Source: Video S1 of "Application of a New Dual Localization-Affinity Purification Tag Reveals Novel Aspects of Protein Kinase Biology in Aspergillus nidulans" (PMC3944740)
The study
The authors make a tag combining GFP with the S-tag affinity peptide (DLAP), attach it to 17 protein kinases at their own genes in the filamentous fungus Aspergillus nidulans, and use it to film where each kinase is and to purify it.

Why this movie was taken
It follows An-Cdc7, a kinase known for its role in DNA replication, in a living cell passing through mitosis. No drug treatment is mentioned for this cell. There are three stacked panels: top, An-Cdc7-DLAP (label Cdc7, grey); middle, Nup49-mCherry (label N49, grey), a nuclear pore protein used to mark the nuclear envelope; bottom, the merge, with An-Cdc7 in green and Nup49 in red. Spinning disk confocal, maximum intensity projections, room temperature. The printed clock is in minutes and runs from -7 to 22 over 30 frames, so about 1 min per frame; what time 0 marks is not stated. No scale bar is given for the movie.

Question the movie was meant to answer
Where is An-Cdc7 in the cell, relative to the Nup49 marker, and does its location change over the course of the movie?

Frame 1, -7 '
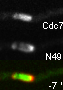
The cell is a filament of *Aspergillus nidulans*, whose nuclei share a tube of cytoplasm. In other eukaryotes, Cdc7, with its regulatory partner Dbf4, phosphorylates the MCM helicase to fire replication origins, so its known work is on nuclear chromatin. Nup49 belongs to the nuclear pore complex, the gate that lets import concentrate such proteins inside the nucleus. Earlier work showed that *A. nidulans* mitosis is partially open: many pore proteins, Nup49 among them, leave the envelope while the membrane and a core of each pore remain, and nuclear proteins can then leak out. The movie tests whether An-Cdc7 disperses with the opened pores, stays with the chromosomes or moves to a mitotic structure, and when it returns.

At present the nucleus holds its contents behind working pores, as expected before mitosis. An-Cdc7 is far more concentrated inside the elongated nucleus than in the faintly labelled cytoplasm, and Nup49 follows the nuclear edge, with an especially strong patch at one end. Near the other end, a band weaker in both markers sets off a small lobe. This could be a nucleolus excluding the kinase, a constriction, or a second nucleus close by; this single projection cannot decide. Nothing here shows whether DNA is replicating.

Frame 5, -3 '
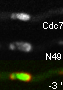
The nucleus still keeps its contents sealed in: over these four minutes An-Cdc7 stays concentrated inside it without any clear rise in the cytoplasm, and Nup49 still surrounds it. By this evidence the pores have not yet opened, and the kinase shows no sign of moving to a spindle or pole-like spot.

The nucleus is mobile and pliable, though. Its main body becomes a little shorter and rounder, and the strong Nup49 patch at its end gives way to a more even arc, after a brief small Nup49 projection beyond the kinase at -4. Cytoskeletal forces probably tug on the envelope, but a nearby Nup49 focus or nuclear rotation could look similar. A faint Nup49 spot now lies farther along the hypha without matching An-Cdc7, so it is not obviously another kinase-filled nucleus.

The dim band and small lobe persist and travel with the main body, which makes a chance passing neighbour less likely and fits a region of one nucleus, perhaps the nucleolus, that holds less kinase.

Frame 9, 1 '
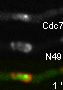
The nucleus is now losing its hold on An-Cdc7, which fits the start of partially open mitosis. The kinase stays strongly nuclear through 0 and then, within about a minute, the nucleus gives up roughly half of its excess over the cytoplasm while the cytoplasm along the hypha brightens by about half. The image background stays constant, so this is a real redistribution, and it favours leakage over destruction alone. Diffuse kinase still stands about threefold above the cytoplasm, so the frame catches the leak in progress.

Nup49 still outlines the nucleus, so the barrier fails before this nucleoporin visibly leaves. In earlier *A. nidulans* work, the mitotic kinases NIMA and Cdk1 promote release of pore proteins such as SonB/Nup98; a similar early step may be opening the pores here.

Some An-Cdc7 remains in a compact bright focus within the Nup49-marked nucleus, away from the dim band; a projection cannot show whether it touches the envelope. This retained pool is probably bound to a spindle pole body, clustered kinetochores or condensed chromatin, which these markers cannot distinguish.

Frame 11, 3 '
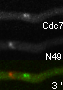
The nucleus is now deep in partially open mitosis. Its diffuse An-Cdc7 falls almost to the cytoplasmic level by 2, while weakened Nup49 still outlines the envelope; by 3, Nup49 has left most of the edge and the cytoplasm along the hypha shows more of it. Barrier failure thus precedes visible Nup49 dispersal by a minute or two, and this is release rather than simple bleaching. Losing Nup49 does not mean the membrane has gone.

The retained An-Cdc7 resists this mixing, so it is probably anchored. Its single focus becomes two close spots between 2 and 3, each dimmer, as if one pool has been shared. Separating spindle pole bodies on a short new spindle would explain this well, although paired kinetochore clusters could look similar.

A Nup49 patch persists at the small lobe without matching An-Cdc7. That envelope region may disassemble later, perhaps beside the nucleolus, or the patch may be an unrelated aggregate; the lobe's identity remains open.

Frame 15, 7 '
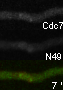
The nucleus appears to pass from dividing its contents to rebuilding its envelope. The two An-Cdc7 foci move apart steadily between 3 and 6, roughly tripling their separation, and then gain no more at 7. This suits spindle poles on a lengthening spindle: in the same study's Video S4, spindle poles marked with GCP3 likewise split from one spot into two and separate over several minutes. Kinetochore clusters could also separate, since no marker here tells them apart.

An-Cdc7 then largely leaves these sites: both foci are distinct at 6 but down to about a third of that brightness at 7, with a slight haze still lingering between them. A change this abrupt suggests regulated release or local destruction rather than bleaching. In yeast, Dbf4 is destroyed during mitosis and early G1 (PMC2682205), so loss of a binding partner is one guess.

Nup49 falls nearly to the cytoplasmic level at the small lobe by 4, so that patch was probably late-disassembling envelope rather than a stable aggregate. From about 5 it gathers faintly around and between the foci, and by 7 forms two broad concentrations, probably pores reassembling around daughter chromatin. An-Cdc7 remains mostly cytoplasmic, so import has not clearly resumed.

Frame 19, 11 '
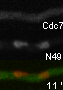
The cell is in late anaphase to telophase, building two daughter nuclei while pulling them apart. Nup49 leaves the cytoplasm and gathers into two compact masses, sharply at 8 and more strongly by 9, probably as pores reassemble on envelope around each chromatin set. The masses end roughly three times farther apart than at 7, with the largest step between 7 and 8; an elongating spindle is the likely driver.

Faint Nup49 links the masses at 8, nearly breaks at 9 and shows again at 10, but by 11 the middle is down to the cytoplasmic level, leaving tapered tails facing inward. The envelope may be pinching away between the daughters, but clearing of Nup49 alone cannot show that. In earlier *A. nidulans* work the envelope pinches at two points and leaves the nucleolus between the daughters, in membrane that largely lacks core pore proteins (PMC4492595), so a pore-poor membrane could still be there.

An-Cdc7 loses its foci, apart from a possible faint speck within one mass at 8, and stays near the cytoplasmic level even within the daughters. Nup49 recovery is therefore ahead of the kinase by at least three minutes: the pores may not yet be import-competent, or An-Cdc7 import may be delayed separately.

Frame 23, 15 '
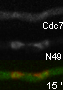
The daughter nuclei are probably becoming import-competent, as expected on entering G1. An-Cdc7 begins to collect in them, hinted at in one daughter from 13 and about a third above the cytoplasm in both by 15, beneath envelope that Nup49 now marks more as a rim than a solid mass. The return starts several minutes after Nup49 gathered and is far slower than the loss, which fits gradual import through rebuilt pores rather than passive mixing. New synthesis could also contribute. The kinase appears diffuse, with no sustained return to the mitotic foci.

The daughters are still moving, and not only apart. They separate slowly to 13, jump outward by 14 with one stretched along the hypha, then come back closer by 15 than they were at 13. Microtubule motors such as dynein may pull, with recoil against a tether or an opposing force. At 14 the stretched daughter trails a faint Nup49 strand that fades out before reaching its sister, and at 15 faint Nup49 lies between them. It could be a drawn-out envelope link or a remnant of the central envelope that encloses the expelled nucleolus in earlier work (PMC4492595).

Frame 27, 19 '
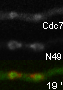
The daughter nuclei are now re-concentrating An-Cdc7, strong evidence that their rebuilt pores can import again. The gain is uneven: contrast stays weak through 17, improves at 18, and by 19 both daughters stand clearly above a cytoplasm that looks somewhat dimmer. That fits recapture of kinase released at mitosis, though new synthesis could still add to it. Nuclear kinase need not be active: in yeast, Cdc7 depends on Dbf4, which is scarce in G1 (PMC2682205).

An-Cdc7 fills the rounder outer part of each daughter, while the inward-facing Nup49-rich ends hold little. These ends may be narrow envelope tails with little volume, or sites where nucleolus is re-forming; the mirror-image arrangement suggests a legacy of division.

The daughters move apart again by 17 and come closer by 19, with the more stretched one rounding up. This second excursion favours opposing cytoskeletal pulls over steady spindle elongation. A faint Nup49 speck stays between them throughout, set apart by a clear gap from the rounder daughter at 17 and 18, so it looks more like a separate envelope remnant than a continuous bridge, though membrane without Nup49 could still connect them.

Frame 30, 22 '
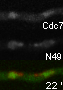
The daughter nuclei hold on to their regained An-Cdc7 while one moves away along the hypha. That daughter travels outward from 19 to 21, stretching as it rounds the bend, and stays there at 22; its sister's main body hardly moves. A pull on one nucleus, probably by dynein on microtubules, explains this better than a spindle pushing both apart. No recoil follows by 22, unlike after the earlier excursions.

Nup49 at the inward ends draws out into narrower tails, the moving daughter's ending in a small bead almost free of An-Cdc7. With a faint Nup49 speck still between the tails, this suggests stretched envelope remnants, though not a proven connection; re-forming nucleoli remain possible.

An-Cdc7 has thus gone from nuclear, to mostly cytoplasmic with paired mitotic foci, and back to nuclear. Its enrichment changes little after 19 and stays well below the pre-mitotic level, about threefold over the cytoplasm at the brightest parts of the daughters against more than tenfold before. Recovery is therefore incomplete, with one pool shared between two nuclei and much still cytoplasmic. The kinase signal in view barely changes from 2 to 22, so bleaching explains little of this.

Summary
The *A. nidulans* nucleus concentrates An-Cdc7 behind its pores, loses it when mitosis opens the barrier, and regains it in two daughters. From -7 to 0, An-Cdc7 stays nuclear within a Nup49-marked envelope. By 1 about half of its nuclear excess has gone, and by 2 most of it, as it rises along the hypha while Nup49 still outlines the edge. This fits the known partially open mitosis, with pores becoming leaky before Nup49 disperses at about 3.

A retained An-Cdc7 pool forms one focus at 1 and two by 3. The foci separate until about 6, probably on or near an elongating spindle, and fade at 7. Nup49 gathers around the daughters from about 7 and is compact by 8 to 9. An-Cdc7 re-accumulates only from about 13 to 15, clearly by 19, probably by import through rebuilt pores, to about threefold over the cytoplasm against more than tenfold before mitosis. The daughters meanwhile shift back and forth, and one is drawn along the hypha by 21, probably by microtubule motors.

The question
The movie answers the broad question clearly: An-Cdc7's location changes. It lies inside the Nup49 boundary before mitosis (-7 to 0), becomes mostly cytoplasmic with one and then two foci (by 2 to 6), and returns inside both Nup49-marked daughters (hinted from 13, clear at 19 to 22). The frames at 1 and 2 show that loss of nuclear retention precedes full Nup49 dispersal.

The identity of the foci is answered only partly. Their duplication and separation resemble GCP3-marked spindle pole bodies in the study's Video S4, but kinetochore clusters remain possible because neither is marked here. The movie shows one cell and does not report kinase activity, DNA replication or what mitotic An-Cdc7 does; in Video S2 a cell lacking An-Cdc7 still builds mitotic spindles, so the foci are not needed for that.

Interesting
1. An-Cdc7 foci drop to about a third of their brightness between 6 and 7, as their separation stalls, and are gone by 9. Regulated release at mitotic exit is plausible, perhaps through loss of a Dbf4-like partner (moderate confidence in the timing, low in the mechanism). Film An-Cdc7 with a spindle pole or kinetochore marker, then with stabilised Dbf4 or an anaphase-promoting complex mutant.

2. Nup49 returns about five minutes or more before An-Cdc7 clearly re-accumulates. Pores may not yet be import-competent, or An-Cdc7 import may be separately delayed (the lag is fairly secure in this cell, its cause is not). Compare An-Cdc7 with an NLS reporter in the same cells; photoconversion would separate returning from newly made kinase.

3. The daughters keep inward Nup49-rich tails with little An-Cdc7, and a faint Nup49 speck sits between them from 15 to 22. The tails could be envelope remnants of division or sites of nucleolar re-formation, and the speck a leftover of the central envelope that holds the expelled nucleolus in earlier work (PMC4492595) (existence likely, identity uncertain). Add membrane and nucleolar markers, and cut between the tails with a laser to test for a tether.

